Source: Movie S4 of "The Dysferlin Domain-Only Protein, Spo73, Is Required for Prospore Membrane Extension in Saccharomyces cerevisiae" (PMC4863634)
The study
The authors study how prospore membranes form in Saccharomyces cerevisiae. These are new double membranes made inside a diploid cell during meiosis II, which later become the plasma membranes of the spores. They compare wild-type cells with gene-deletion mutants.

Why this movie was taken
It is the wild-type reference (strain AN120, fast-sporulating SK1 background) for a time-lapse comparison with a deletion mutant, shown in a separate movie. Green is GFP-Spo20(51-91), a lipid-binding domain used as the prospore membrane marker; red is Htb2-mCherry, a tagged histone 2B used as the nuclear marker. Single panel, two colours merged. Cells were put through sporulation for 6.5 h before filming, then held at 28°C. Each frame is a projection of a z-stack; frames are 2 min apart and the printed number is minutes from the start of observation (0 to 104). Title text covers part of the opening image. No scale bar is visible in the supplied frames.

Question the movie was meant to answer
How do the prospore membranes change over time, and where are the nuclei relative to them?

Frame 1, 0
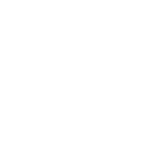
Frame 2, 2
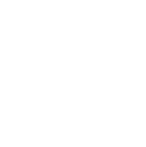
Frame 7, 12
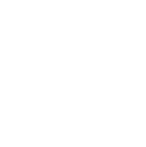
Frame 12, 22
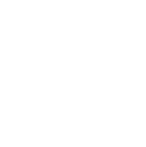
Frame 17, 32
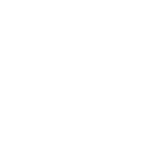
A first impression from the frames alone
Only three clear membranes form from the outset, and one meiotic nucleus stays outside in a wild-type cell. Seen: three membrane sites are resolved from the start, two at one pole and one at the other, and three spheres are present at the end. A fourth Htb2-mCherry mass emerges beside the lone membrane. It lies clear of that membrane's outline around clocks 74-94 with no complete rim of its own, and it is still visible at clock 104. Established: sporulating yeast can make fewer than four spores by modifying fewer spindle pole bodies. Inference: the missing membrane looks like a failure to initiate and not a late failure of capture, because no comparable fourth site grows at that pole. This matters for the comparison because the wild-type reference cell itself may lack one package.

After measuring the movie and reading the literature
Wild-type example cell leaves one nucleus unwrapped
The single yeast cell shown as the normal reference makes only three of the usual four spore membranes, and one of its four nuclei shows no membrane of its own, which matches a known, fairly common variation.

Untested first: why the fourth membrane is missing cannot be tested here, because there is no spindle-pole marker, no single z-slices and no frames before the membranes appear. Everything below concerns one cell.

In yeast meiosis II, a membrane normally grows from each of four spindle poles and wraps each of four nuclei. In this wild-type reference cell there are three membranes and four nuclei. At the start one membrane site is seen at the left pole and two at the right. The left site has 0.42-0.53 of the right pair's signal, so two stacked sites are unlikely. After anaphase the chromatin at the left pole resolves into two masses of similar histone content. They overlap the lone membrane at 44-58 min, then part. From about 74 min one lies mostly outside, with no rim by a measurement that does find the dim lone membrane's rim. In the last two or three frames the spheres crowd together and the test is no longer clean.

Two faint spots count against a simple statement that no fourth site ever existed. One lies on the midzone side of the lone membrane from about 12 to 34 min, at 1-2% of a site. Another is seen in a single frame at the outer edge of the protruding chromatin, under 1% of a site. Neither grows. Sites above 5% would have been found; smaller ones might not. A tiny aborted site therefore remains possible.

All three membranes hold a nucleus. In the spo73 movie four membranes form, at least one stays empty and nuclei lie outside. The wild-type cell thus looks like missing membrane formation and not failed capture.

None of the four other movies shows three membranes. The paper pictures the same cell in Fig. 2B, loose nucleus included, and cites it as efficient capture. Its Fig. 2A score counts membranes, so this cell is 3/3 there and 3/4 by nuclei. The mutant conclusion stands. Fig. 6A shows roughly 13% three-spored asci in wild type.

The phenomenon is established: a review attributes triads to fewer modified spindle poles, tuned by acetate, and an earlier study imaged three-membrane cells with unwrapped nuclei using the same marker, and notes that cells fated to form two or three gametes occur even in high carbon. What is new is only that this reference cell is such a case: worth a caption note, biologically ordinary.

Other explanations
1. A fourth site began and aborted or merged, before filming or as one of the faint spots (about 12%). For: one spot persists and ends at the lone membrane's mouth; another appears for one frame next to the uncovered chromatin. Against: both are at most about 2% of a site and neither grows; small spots also occur in S1, S3 and S5, which have four membranes.
2. A fourth membrane hidden above or below the lone one (about 3%). For: the two nuclei overlap the lone membrane at 44-58 min. Against: signal ratio about 0.5; no second rim as they part.
3. Failed capture by an existing fourth membrane (about 2%). Against: it predicts an empty membrane as in S5; none is seen.
4. Thin fourth rim lost in projection (about 2%). Against: the dim lone rim is found by the same measurement. Single slices would settle it.
5. Nucleus of a neighbouring cell (under 1%). Against: it arises from the same anaphase mass.

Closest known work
PMC6711709 (passages opened), nearest. Same: same membrane marker; low carbon gives cells with three (n=80) or two (n=46) membranes, with some nuclei devoid of membrane. It also notes that even in high carbon some cells are fated to form three or two mature gametes. Differs: nucleoporins were the question, and the low-carbon images are of fixed cells.
PMC10890087 (passages opened): review; triads, dyads and monads come from modifying fewer spindle pole bodies, depending on acetate. Nickas 2004, Taxis 2005 and Renicke 2017 were seen only as its citations.
PMC4863634: source paper (passages opened).
PMC4659569 (passages opened): SPO73 and SPO71; does not describe this case in the passages read.
PMC3213374: not available.
Left as new: only that this particular reference cell is such a case, and that the paper's per-membrane score does not count its loose nucleus.

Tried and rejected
Hidden fourth site: integrated signal, unlikely. Thin fourth rim: line and sector profiles with the lone membrane as positive control, not found. Midzone spot as fourth pole: position and size, not supported. Fourth site at the uncovered chromatin's outer edge, frames 14-25: one spot in one frame at z 4.7, not sustained; too small to exclude or accept. Chromatin fragment: Htb2 fits, rejected; the overlapping right-hand nuclei are fitted less reliably. The larger fourth mass fitted at frames 52-53 (sigma 10) coincides with spheres moving together and is not claimed as swelling. Automatic distances at frames 26-28 picked the wrong pole and were discarded.

